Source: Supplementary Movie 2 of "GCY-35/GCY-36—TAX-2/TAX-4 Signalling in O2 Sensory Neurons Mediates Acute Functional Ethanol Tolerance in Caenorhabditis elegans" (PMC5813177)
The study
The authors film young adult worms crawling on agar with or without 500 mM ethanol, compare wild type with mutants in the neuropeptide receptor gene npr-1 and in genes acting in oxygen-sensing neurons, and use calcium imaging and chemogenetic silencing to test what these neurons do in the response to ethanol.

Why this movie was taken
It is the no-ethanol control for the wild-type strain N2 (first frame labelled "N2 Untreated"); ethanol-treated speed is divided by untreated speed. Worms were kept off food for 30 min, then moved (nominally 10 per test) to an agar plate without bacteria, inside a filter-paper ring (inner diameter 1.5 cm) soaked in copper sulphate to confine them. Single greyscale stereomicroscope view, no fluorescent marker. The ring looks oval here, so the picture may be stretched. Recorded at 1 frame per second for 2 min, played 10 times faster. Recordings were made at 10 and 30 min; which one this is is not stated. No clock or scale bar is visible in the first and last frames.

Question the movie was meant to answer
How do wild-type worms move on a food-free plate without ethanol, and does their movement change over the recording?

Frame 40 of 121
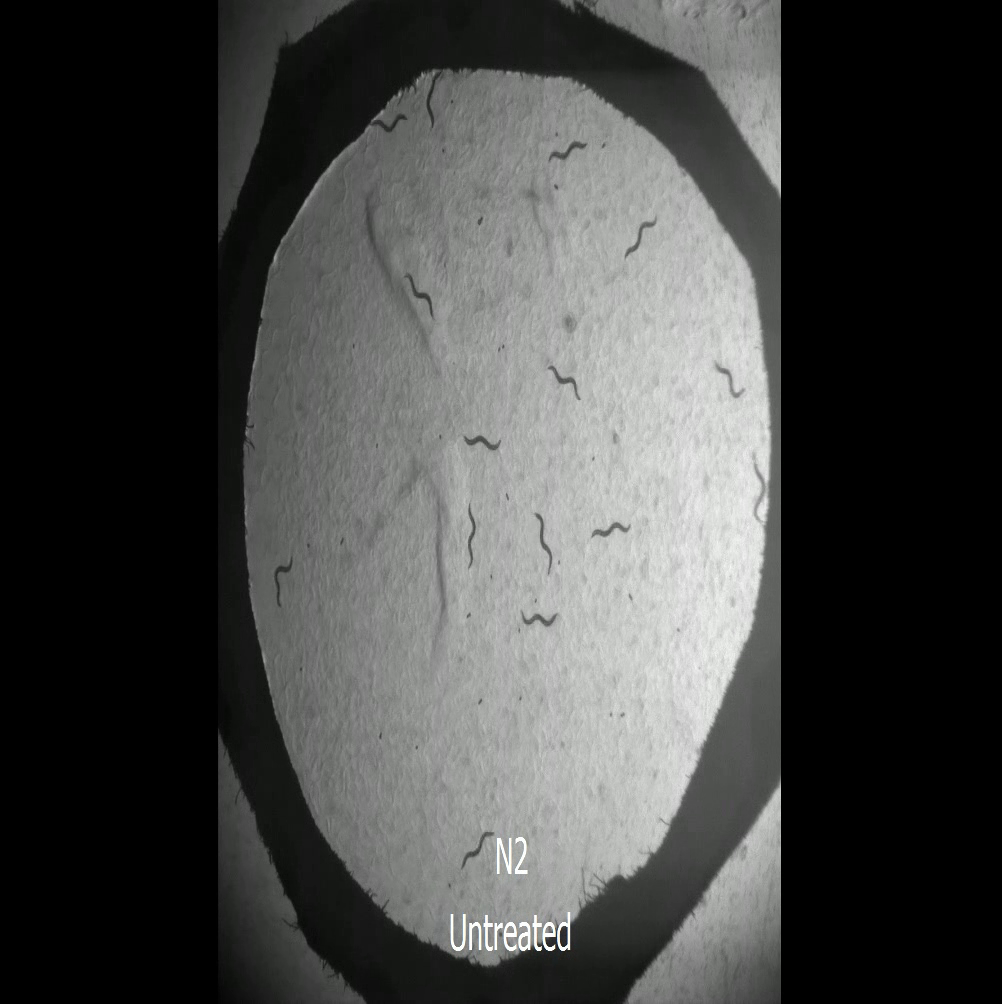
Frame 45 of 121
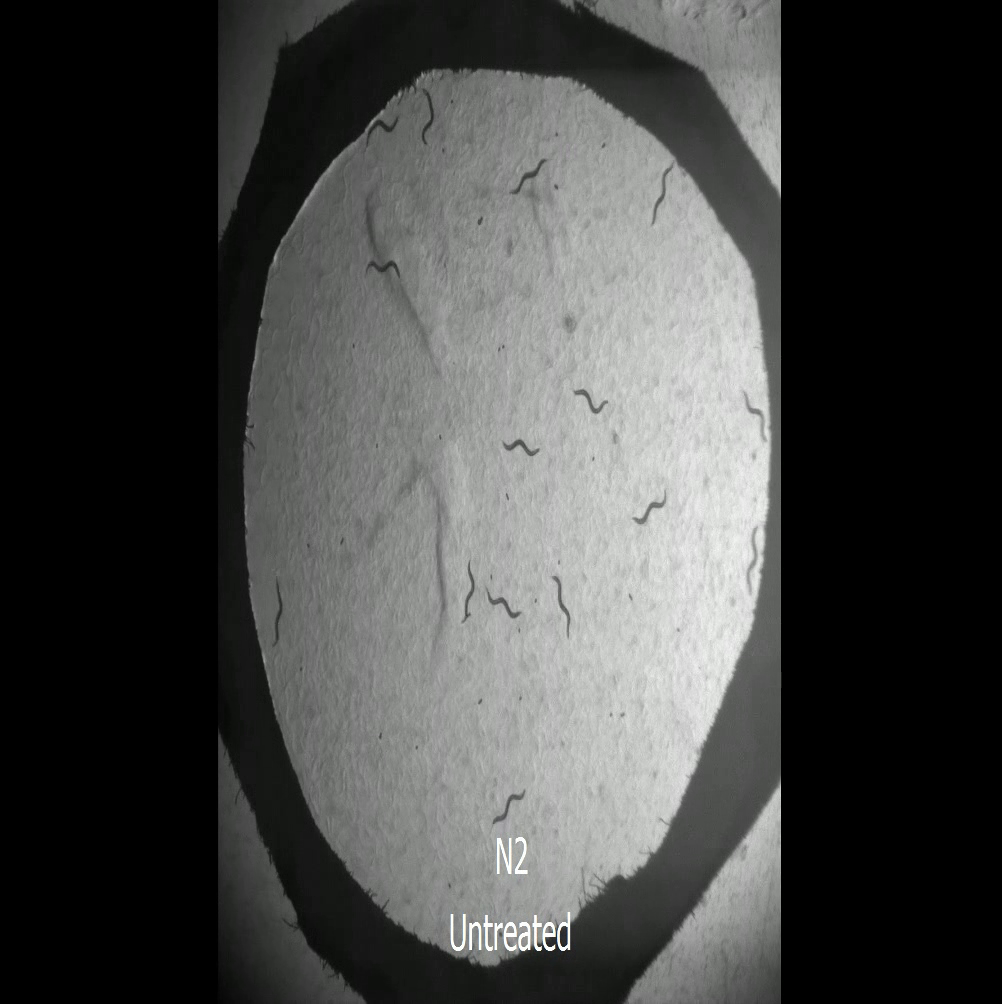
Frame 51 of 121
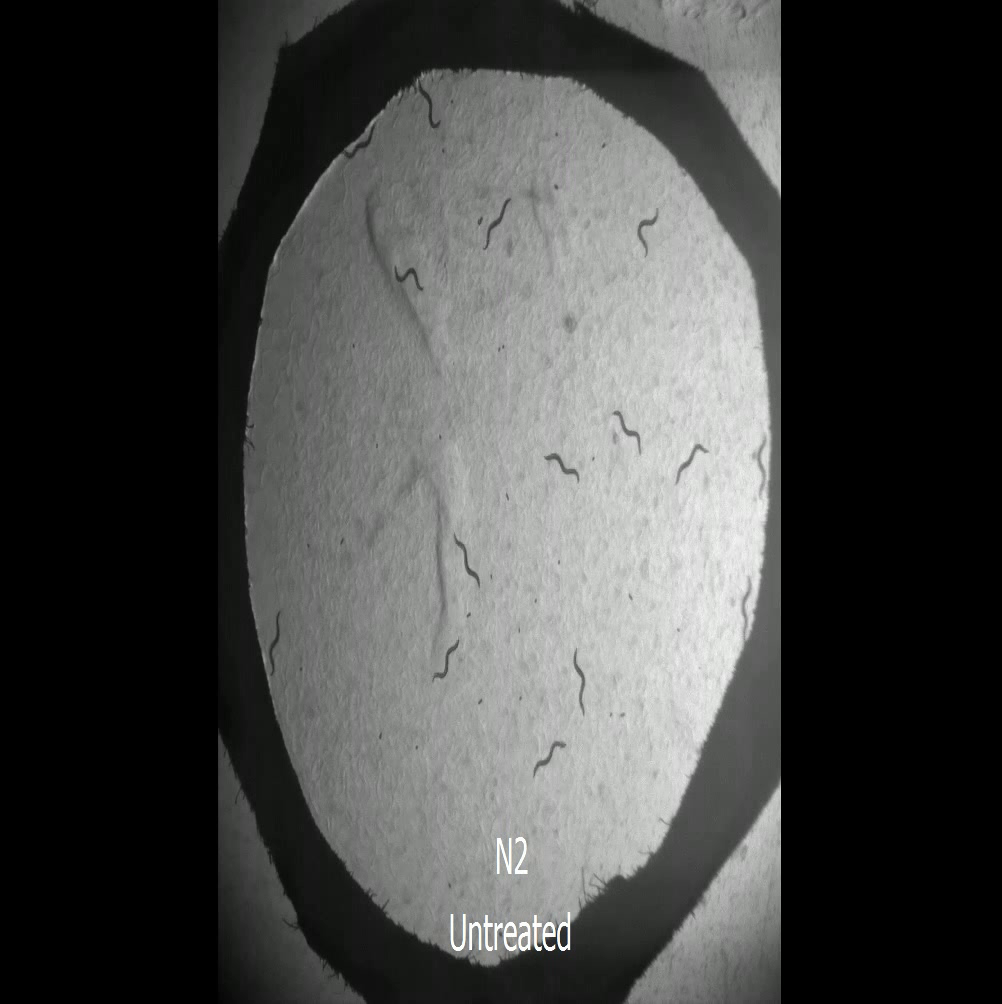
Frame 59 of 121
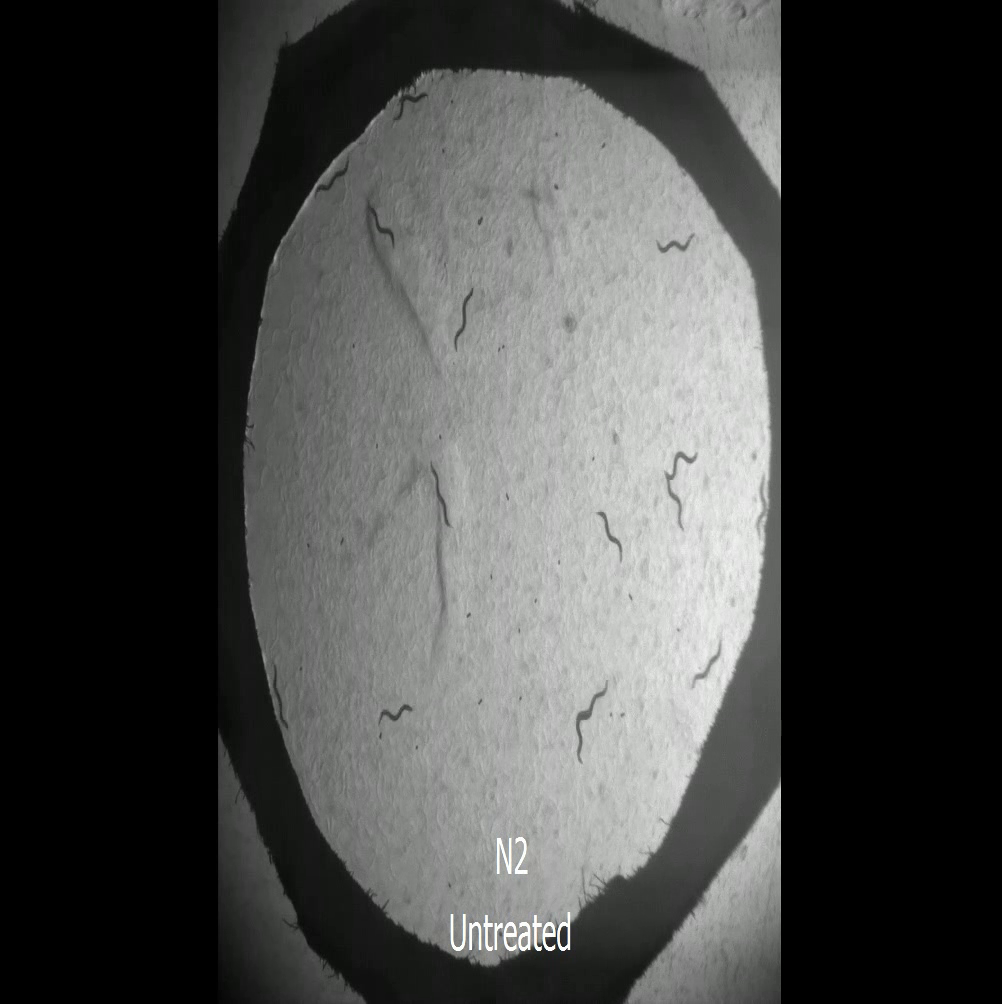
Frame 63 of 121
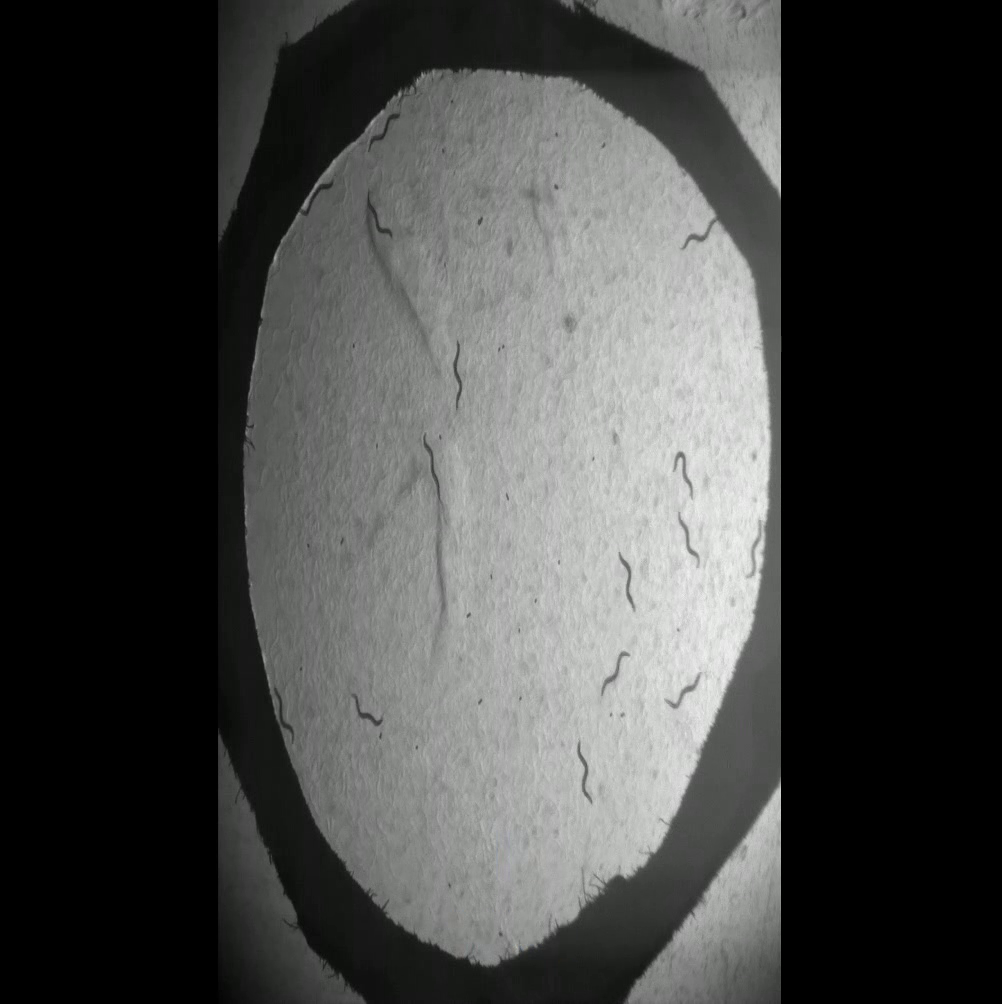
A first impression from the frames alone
One worm crawls a complete, nearly closed clockwise circle of about 4–4.5 mm without a clear reversal. Seen, by linking positions across the contact sheets: the worm heads down from the centre (36–48), turns left (55–61), climbs the left side (67–83), turns right (86–98), then heads down again (105–121) almost onto its own track of about frame 48. Every heading change has the same sign. Using the inferred ring scale separately for the two picture axes, the loop is about 4.4 mm wide and 4.4 mm tall. Its circumference divided by about 73 s gives roughly 0.19 mm/s, which matches the other runners. Established: forward runs on agar can be curved by biased head and neck bending. Inference: this is a steady internal dorsoventral steering bias held for over a minute, not random wandering. The return leg lies in open agar, so wall-following does not easily explain it. The notes describe local steering bends but never that they sum to a full loop.

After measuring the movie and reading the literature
One untreated worm crawls a full circle
One untreated worm in this movie really does crawl a full clockwise circle about 4 mm across and return onto its own path; long one-sided curves also occur in other untreated movies of the set, and published work already describes them as part of normal C. elegans forward crawling.

The cause could not be tested: the worm's dorsal and ventral sides cannot be told apart, no midline was analysed, and every movie has the copper ring.

What is seen is one worm, of about 15 detected per frame, crawling a full clockwise circle. It leaves a coiled posture at frames 11-14, enters the crowded centre, and then heads down, left, up, right and down again. I followed it through four contacts; only the overlap at 100-105 needs judgement. Over frames 36-121 it crawls 14.6 mm at 0.185 mm/s without a reversal and turns 362 degrees with no change of sign. At frame 119 it is 0.03 mm from where it was at 48. The box is 4.4 by 4.3 mm if the ring is round and 15 mm wide; stretch cannot create the winding.

It is not wall-following: it stays at least about 1.8 mm from the ring. Memoryless turning is also a poor account: all 14 one-millimetre steps go the same way, although the two-millimetre tests are weak (p = 0.03 from frame 36, 0.06 from 48) and the worm was chosen for being striking. Copper may contribute. The two highest curvature values lie 1.8-2.7 mm from the ring and the lowest on the open outward leg; yet the return leg, more than 4.5 mm away, is again strongly curved (0.55 rad/mm).

Long one-sided turning is shared, full circles are rare. In four untreated movies 8 of 44 runs turn at least 180 degrees and 2 of 44 at least 300; those two, one worm each in the npr-1 gcy-35 and rescue movies, exceed 360. The npr-1 movie has none. Neighbouring two-millimetre steps share a sign in 57 of 64 cases. Both senses occur (24 and 20), which speaks against a common drift but not against a radial gradient. Some runs are not one-sided (ratios 0.43, 0.48, 0.48, 0.04), and interior runs in this movie are less so (0.69, n = 5). Ethanol movies gave too few runs.

A persistent bending bias is the most likely account; 'dorsoventral' and 'internal' are inferred, and slow curvature drift would look the same.

The source paper's text, Figs 1 and 4 and supplementary legends report speed only; the supplementary plots were not opened. The behaviour is in print: Stephens and colleagues report 'an abundance of arcs' and memory of two minutes or more, and a 2024 model gives curved paths several body lengths across. The circle is confirmed, its interpretation partly supported, and the kind of behaviour already known.

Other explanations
1. Steering by a copper gradient or ring, as main cause about 15%. For: the two highest curvature bins (0.60, 0.61 rad/mm) lie on the left side, 1.8-2.7 mm from the ring; the outward leg in the open has only 0.25-0.31; copper is repellent (established). A radial gradient could bend worms either way, so balanced handedness does not exclude it. The rescue-movie loop has 42% of its points near the wall. Against: 0.34 at the closest approach, 0.55 on the return leg more than 4.5 mm from the wall; the npr-1 gcy-35 loop (+391 deg) has 0% of its points in the near-wall zone. Copper was not measured.

2. Slowly varying curvature, with no fixed bias: cannot be separated from the best explanation in 2 min; counted within it.

3. Identity swap, about 5%. For: body overlap at 100-105. Against: checks, and +202 deg in frames 50-90 with no join.

4. Response to the agar groove, tracks or contacts, about 8%. For: scratches near the centre, four contacts. Against: at least the 50-90 stretch turns without contact. Not tested formally.

5. Step-by-step independent turning, about 2%: rejected by a check, within the selection limits stated.

6. Display stretch: excluded for winding and sign; it can change only size and roundness. A rotation or drift common to the whole plate: not supported, as both senses occur (24 and 20).

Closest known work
Nearest: PMC11317559 (passages opened; Markov model of foraging off food, PNAS 2024). One fast run state gives 'ventrally biased curved trajectories with a diameter that is several times the body length and a period orders of magnitude longer than the body wave period'; a slow state gives 'loopy trajectories'. Same: curved forward paths without food on the scale of millimetres. Differs: drawn from a posture model with the side known; no copper ring or crowd; here the side and posture state are unknown.

PMC2982830 (passages opened; Stephens 2010): between abrupt turns orientation memory lasts 'two minutes or more', with non-monotonic correlations 'corresponding to an abundance of arcs'. Same: arcs on this time scale. Differs: a population statistic; no closed loop in the passages read.

PMC3818405 (passages opened; Peliti 2013): gently curving segments between sharp turns; direction kept over tens of minutes. Differs: longer scale.

PMC5662291 (passages opened): calls runs comparatively straight; no loops in the passages read.

PMC3531390: title and abstract opening only; male motor handedness, a different behaviour.

Left as new: nothing general; only this individual closed loop in this assay.

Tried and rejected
Identity swap at four contacts: not found, but 100-105 needs judgement. Wall-following: rejected, nearest approach about 1.8 mm; a longer-range copper effect is not rejected. Random-sign turning: rejected. Uniqueness of long one-sided turning: rejected; other worms here sweep +243 (hand-joined), -220 and +261 deg, though none of these is shown to close a circle, and two worms in other movies exceed 360 deg. Common handedness: none, 24 and 20. Ethanol movies as negative control: failed, 1 run only (-4 deg, ratio 0.21). Static false detections after the text label vanishes near frame 61 were excluded by the motion criteria in a check. Not done: midline analysis, formal test of curvature against wall distance, copper-free arena.

